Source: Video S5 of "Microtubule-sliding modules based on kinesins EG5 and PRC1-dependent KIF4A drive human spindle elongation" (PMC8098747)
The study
The authors deplete or inhibit mitotic motor proteins, singly and in combination, in dividing human cells and film anaphase to test which of them contribute to spindle elongation (the moving apart of the two spindle poles).

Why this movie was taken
It tests two kinesin-6 motors, MKLP1 and MKLP2, with and without activity of EG5 (kinesin-5). Live RPE-1 cells stably express CENP-A-GFP (kinetochores) and centrin1-GFP (centrosomes/centrioles), both shown in green. Top panel: cell treated with siRNAs against MKLP1 and MKLP2. Bottom panel: same siRNAs plus EG5 inhibition with 40 µM STLC, which in these experiments was generally added in late metaphase. White arrowheads mark centrioles in the matching paper figure. There is no untreated control panel. Swept-field confocal imaging, one image every 15 s; printed clock 0 to 330 s. How the clock's zero relates to anaphase onset is not stated for the movie. Scale bar 1 µm.

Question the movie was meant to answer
How do the spindle poles and kinetochores move over time in cells depleted of both kinesin-6 motors, and does inhibiting EG5 as well make any difference?

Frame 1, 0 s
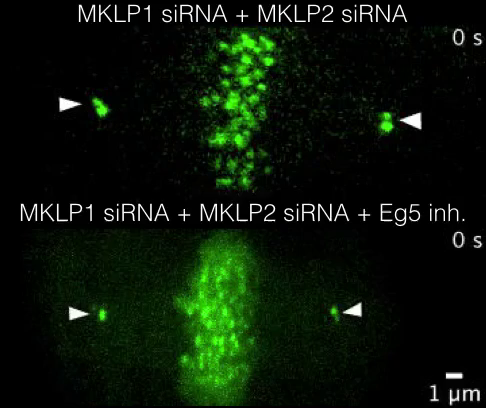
These are two human RPE-1 cells in mitosis, each with a bipolar spindle whose poles are marked by centrin1-GFP in the centrioles and whose kinetochores are marked by CENP-A-GFP. Normally, once cohesin is cleaved, sister kinetochores ride shortening k-fibres toward the poles (anaphase A) while the poles themselves move apart (anaphase B). In human cells, elongation is thought to come largely from sliding of antiparallel microtubules in the central spindle. EG5, a tetrameric plus-end motor, can push such microtubules apart. MKLP1, in centralspindlin, and MKLP2, which brings the Aurora B complex to the midzone, organise that region and might also help drive sliding. The experiment asks whether poles still separate without both kinesin-6 motors, and whether EG5 accounts for what remains.

Both cells are probably in late metaphase or just at anaphase onset: kinetochores form one equatorial band midway between the poles, with no clear gap between two sister sets. The poles lie about 17 µm apart in the kinesin-6-depleted cell and about 14 µm apart in the EG5-inhibited one, so each must be judged against its own start. The second spindle remains bipolar despite STLC, consistent with late drug addition. Its hazier plate probably reflects CENP-A-GFP spread along chromosome arms.

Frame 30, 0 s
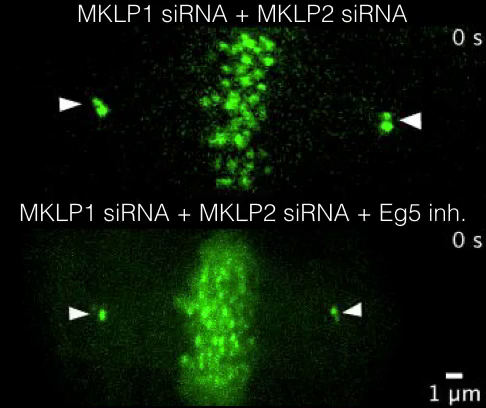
Neither cell has moved on: the clock still reads 0 s, and the poles and kinetochores are exactly where they were. This is the opening time point held on screen, so no biological time has passed, and the stillness says nothing about whether losing the kinesin-6 motors, or inhibiting EG5 as well, stalls the spindle. Any effect on anaphase has to be read from later time points, by comparing each cell's pole separation with its own starting value of about 17 or 14 µm.

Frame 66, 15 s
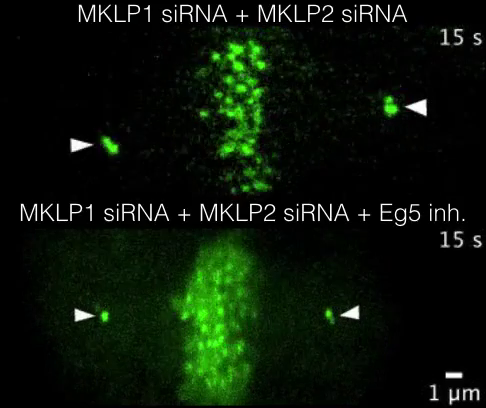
The kinesin-6-depleted spindle is turning as a unit rather than elongating. Its poles swing about 11° in 15 s, one shifting roughly 2 µm and the other about 1 µm. The kinetochore band tilts with them by the same angle and in the same sense, so k-fibres still couple chromosomes to both poles. Pole separation stays near 17 µm, which means the centriole movement is reorientation and not anaphase B. Cortical dynein pulling unevenly on astral microtubules is a probable cause, although rotation of the whole cell would look similar.

The EG5-inhibited spindle barely turns. Its poles are perhaps 0.4 µm closer, at about 13.6 µm. Lost outward push from EG5 could do this, but so could a slight tilt in depth, and one interval cannot decide.

Neither cell shows a clear gap between two sister kinetochore sets, so both still look like late metaphase or the very start of anaphase, and the test of elongation has yet to begin.

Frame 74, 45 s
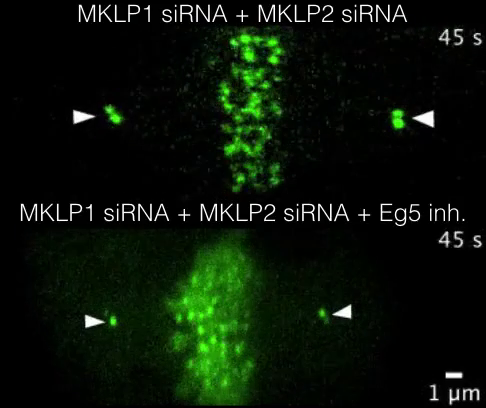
The EG5-inhibited spindle keeps shortening, which strengthens the earlier hint. Its poles draw in from about 13.6 to 12.7 µm over 30 s, in similar steps at each time point, and both centrosomes move inward. With EG5 blocked, inward forces probably win: sister kinetochores still linked across the plate can pull on the poles through k-fibres, while minus-end-directed motors and microtubule depolymerisation at the poles may add to this. STLC added at metaphase makes many RPE-1 spindles collapse (PMC9393730), which fits. Tilt in depth could mimic it, but would have to exceed 20° from the start. A few kinetochores reach toward one pole, yet no sister gap opens.

The spindle lacking only the kinesin-6 motors now swings back, by roughly 9°, undoing most of its first turn. The motion is therefore a rocking, as if the pull on the astral microtubules alternates, rather than a steady turn to a new orientation. Its pole axis ends nearly perpendicular to the plate and its length stays near 17 µm. Some kinetochores at the plate's edges now lie in two columns, perhaps early sister separation or simply bi-oriented pairs seen more edge-on. Neither spindle has begun anaphase B.

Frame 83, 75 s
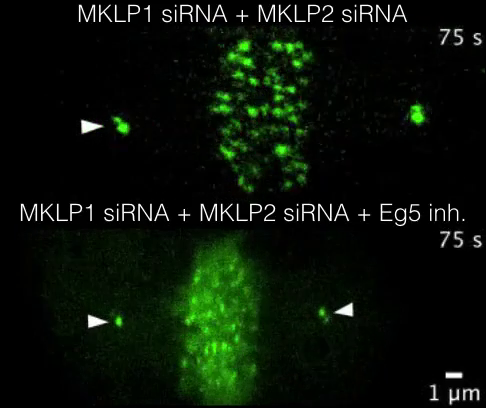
The cell lacking only the kinesin-6 motors enters anaphase. Sister kinetochores, partly overlapping at 60 s, part into two sets about 3 µm apart by 75 s, with the clearest gap at the plate's edges and some CENP-A signal still between them. The leading kinetochores lie closer to both poles, so k-fibres are shortening, which is anaphase A; separase has presumably cleaved cohesin. Poles stay about 17.2 µm apart until 60 s, then reach about 17.9 µm in the same 15 s in which the sisters part, possibly the first anaphase B but only one interval. The rocking goes on, with the axis tipping about 5° by 60 s and partly returning.

The EG5-inhibited cell still looks like metaphase. Its outlying kinetochores rejoin a more even plate without a sister gap, probably as chromosomes oscillate. Its shortening slows to about 0.4 µm, leaving 12.4 µm, perhaps as inward pull and plate resistance near balance. Because the two cells are now at different stages, their pole movements cannot yet be compared as anaphase B.

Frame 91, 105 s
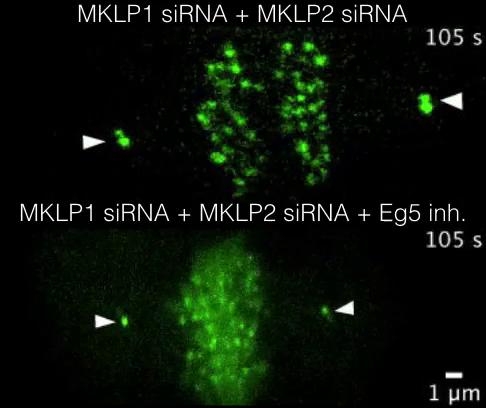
Anaphase A and anaphase B now run together in the cell lacking only the kinesin-6 motors. The sister kinetochore sets move from about 3 to 4.8 µm apart and an almost clear gap opens between them. Pole separation accounts for only part of this, as each set also ends roughly 0.7 µm nearer its own pole, so k-fibres are shortening fast. The poles gain about 0.3 µm at each time point, from 17.9 to 18.4 µm, which strengthens the earlier hint of elongation. Some outward force therefore probably survives the double depletion. EG5 sliding of antiparallel microtubules is one candidate; residual kinesin-6 or cortical pulling are others. The spindle also tips by about 5°, suggesting continued uneven astral pulling.

The EG5-inhibited spindle is close to a steady length, losing only about 0.2 µm to reach 12.2 µm. More kinetochores lie at both poleward margins of its plate, perhaps the first sister separation, but the plate is barely wider than before and has no gap, so this could still be metaphase oscillation.

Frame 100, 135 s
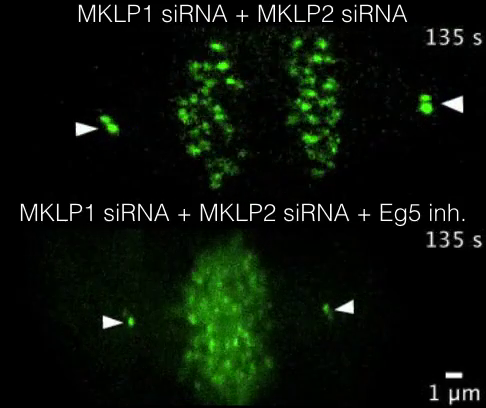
In the cell lacking only the kinesin-6 motors, spindle elongation is now sustained. Its poles part from about 18.4 to 19.1 µm, roughly 0.35 µm at each time point, while the spindle axis tips back by about 4°. The sister kinetochore sets move from about 4.8 to 6.5 µm apart, a little less than in the previous 30 s, leaving a wide gap, and each ends about 0.5 µm nearer its pole. K-fibre shortening therefore still contributes more than pole separation, though it is already slower than just after the split. Steady elongation after this depletion makes a remaining outward force more likely, with EG5 sliding still one candidate, although without an untreated cell alongside we cannot say here whether the rate is normal.

The EG5-inhibited spindle loses another 0.3 µm, to about 11.9 µm, mostly because one pole moves inward. Its kinetochores remain abundant along both plate margins and the plate is at most slightly broader, keeping early sister separation possible. No clear gap opens, so anaphase remains unproven and its shortening cannot yet be called failed anaphase B.

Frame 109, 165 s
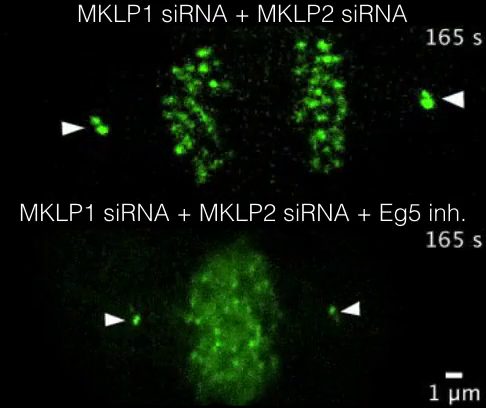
Pole separation now contributes about as much as k-fibre shortening to chromosome segregation in the cell lacking only the kinesin-6 motors. Its poles again part by about 0.35 µm at each time point, from 19.1 to 19.8 µm. The sister sets move from about 6.5 to 7.9 µm apart, ending only about 0.3 µm nearer their own poles on average, so anaphase A is slowing while anaphase B holds its pace. The spindle has lengthened by about 2.5 µm from its start, so MKLP1 and MKLP2 at full levels are not needed for substantial elongation. EG5 sliding and cortical pulling both remain possible sources of force.

The EG5-inhibited spindle holds its length at 11.9 µm. Both centrosomes and the plate drift about 0.3 µm in the same direction, which is translation, not elongation. Its CENP-A band has begun to broaden along the spindle axis, by a few tenths of a micrometre, as kinetochores gather at both margins. Sister kinetochores may therefore be starting to part while the poles stand still, but without a clear gap anaphase cannot be confirmed.

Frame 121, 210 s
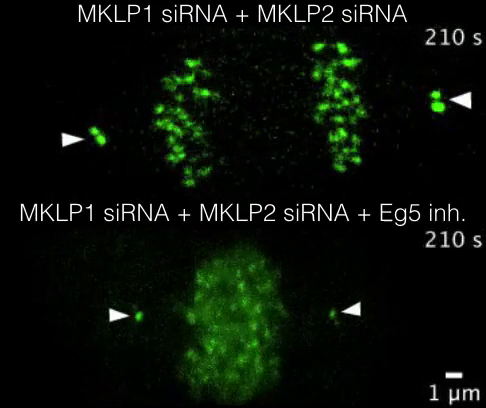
Both parts of anaphase continue in the cell lacking only the kinesin-6 motors, but more slowly. The sister kinetochore sets move from about 7.9 to 9.5 µm apart over 45 s, while the poles separate from about 19.8 to 20.6 µm. Each set ends roughly 0.4 µm nearer its own pole, so k-fibre shortening supplies slightly more than half of this segregation, at less than half its speed just after the sisters split. Pole separation is easing too, with a gain near 0.35 µm by 180 s and then closer to 0.2 µm per time point, although these steps approach measurement error. The spindle axis still rocks by a few degrees, consistent with uneven astral pulling.

The EG5-inhibited spindle stays near 11.7–11.8 µm, yet its CENP-A band keeps widening along the spindle axis, and its middle is now slightly dimmer than its two flanks. Kinetochores are probably sorting into two sister sets, a slow anaphase A on a spindle that does not elongate. Chromosome disorder within a metaphase plate could still give this appearance, because the dip is shallow and many kinetochores remain between the flanks.

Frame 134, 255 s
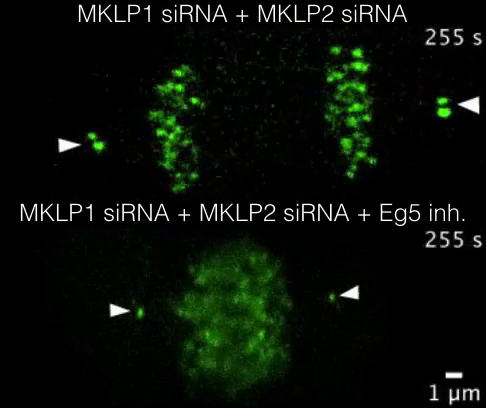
Anaphase B is slowing in the cell lacking only the kinesin-6 motors, while k-fibre shortening continues. Its poles part from about 20.6 to 21.1 µm, nearer 0.17 µm per time point than the earlier 0.35, which strengthens the hint that elongation was easing. The sister kinetochore sets still separate, from about 9.5 to 10.8 µm, each ending roughly 0.4 µm nearer its pole. Shrinking antiparallel overlap or a weakly organised midzone could explain the slowdown, but so could the normal end of elongation, and this movie has no control to separate them.

The EG5-inhibited cell is now probably in anaphase. Its CENP-A mass widens by another 0.5 µm or so along the axis and resolves into two groups whose densest parts lie nearly 3 µm apart, with a dimmer but still filled zone between. Kinetochores also lie closer to both poles than before, as k-fibre shortening would bring about. The poles meanwhile stay near 11.6–11.7 µm while the axis tips by about 4°, so some forces can still reorient the spindle but none lengthens it. This looks like slow anaphase A without anaphase B; disorder or plate tilt fits less well, because the two groups have kept moving apart.

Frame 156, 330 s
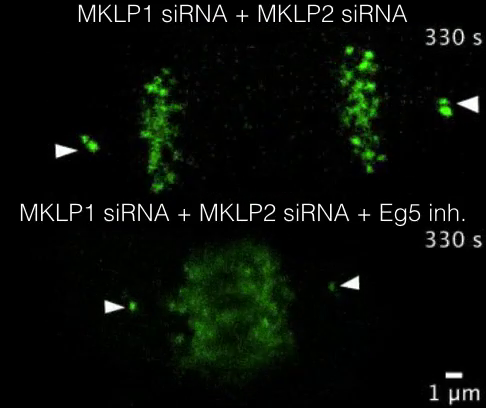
The EG5-inhibited spindle now lengthens for the first time. Its poles hold near 11.7 µm until 285 s, then reach about 12.1 µm by 315 s and stay there. Its CENP-A mass completes its sorting into two sets, whose densest parts move from about 3 to 4 µm apart as the zone between them dims to roughly half their brightness. Sister separation is now hard to doubt, so the gain may be the start of slow anaphase B without EG5 activity, driven by cortical pulling or by KIF4A sliding. The KIF4A route may itself be weak here, since MKLP2 carries Aurora B to the central spindle (PMC7337490) and Aurora B activates KIF4A (PMC7041678). Tilt in depth could also explain so small a change.

In the cell lacking only the kinesin-6 motors, elongation is nearly spent: the poles part from about 21.1 to 21.6 µm, roughly 0.1 µm per time point. Its sister sets move from 10.8 to 12.4 µm apart, each about 0.5 µm nearer its pole, so k-fibre shortening now dominates. In total this spindle gained a little over 4 µm. In the two minutes after its sisters began to part, the second cell's poles gained only about 0.4 µm, against about 3 µm in the first cell, but with one cell each EG5's share cannot be fixed.

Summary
Anaphase separates sister kinetochores by shortening k-fibres (anaphase A) and by moving the spindle poles apart (anaphase B), probably mainly by sliding antiparallel midzone microtubules. The cell depleted of both kinesin-6 motors did both. It rocked at constant length until about 60 s, and its sister kinetochores split by 75 s, about 3 µm apart. The poles then parted by about 0.35 µm per time point until about 180 s and slowed to 0.1 by the end. Pole separation rose from about 17 to 21.6 µm and sister sets reached about 12 µm apart, with k-fibre shortening, fastest just after the split, supplying more than half of that.

The cell also treated with the EG5 inhibitor behaved differently. Its spindle shortened from about 14 to 12.4 µm by 75 s and then crept to about 11.7 µm by 255 s. Its kinetochore band began to broaden at about 150–165 s, was faintly two-lobed by 210 s, and by 330 s had sorted into two sets about 4 µm apart with an incomplete gap. The poles stood still during most of this and regained only about 0.4 µm at the end. This is most likely slow anaphase A with almost no anaphase B.

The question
The movie answers partly. Its first half is clear for this cell: after siRNA against both kinesin-6 motors, kinetochores separate and poles move a little over 4 µm apart (75, 105, 210 and 330 s), so full MKLP1 and MKLP2 levels are not needed for substantial elongation. Residual protein is possible. The untreated cell in another movie of this study gained about 9 µm in a comparable 4.5 min, so elongation may be reduced, but that is one cell against one.

With EG5 also inhibited, the poles end nearer together than they began (0, 45, 210 and 330 s) and kinetochores separate late and slowly. Aligned to each cell's own sister split, the poles gain about 3 µm in two minutes without the inhibitor and about 0.4 µm with it. A cell given only the EG5 inhibitor in another movie of the study first shortened, then elongated by about 7 µm, and STLC alone did not significantly slow anaphase elongation in RPE-1 cells (PMC9393730). Together these suggest that EG5 and a kinesin-6-dependent activity can each support elongation and that losing both nearly stops it. That activity need not be sliding by kinesin-6 itself: MKLP2 brings Aurora B to the midzone (PMC7337490), where it activates KIF4A (PMC7041678). Onset in the second cell is uncertain, the starting lengths differ, and there is one cell per condition, so this is suggested, not shown.

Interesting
1. The EG5-inhibited spindle loses about 1.3 µm in its first 45 s, before any sister gap. EG5 may be bearing load against inward forces at metaphase. The cell given only the inhibitor in another movie also shortened, by about 3 µm, before its sisters parted, and STLC at metaphase collapses most RPE-1 spindles (PMC9393730). Confidence is fairly good, although tilt or an earlier trend could contribute. Filming before and after STLC in three dimensions, with and without dynein or HSET/KIFC1 inhibition, would test it.

2. The kinesin-6-depleted spindle swings about 11° in 15 s, swings most of the way back in the next 30 s, and keeps rocking during elongation. The plate turns with the poles, so the motion is clear, but its cause is not. Alternating cortical dynein pulling is likely, and whole-cell rotation is possible. Imaging the cell cortex, and depleting LGN or NuMA, would separate them. Filming many untreated cells would show whether the depletion matters.

3. In the same cell, one sister set stays about 0.8 µm nearer its pole than the other, from 105 s (about 6.4 versus 7.2 µm) to 330 s (about 4.2 versus 5.0 µm). The plate was already off-centre by a similar amount before the split, so the half-spindles may shorten at matched rates from unequal lengths. Confidence is low, since tilt could do this. Three-dimensional tracking with photoactivatable tubulin would measure depolymerisation at each end.

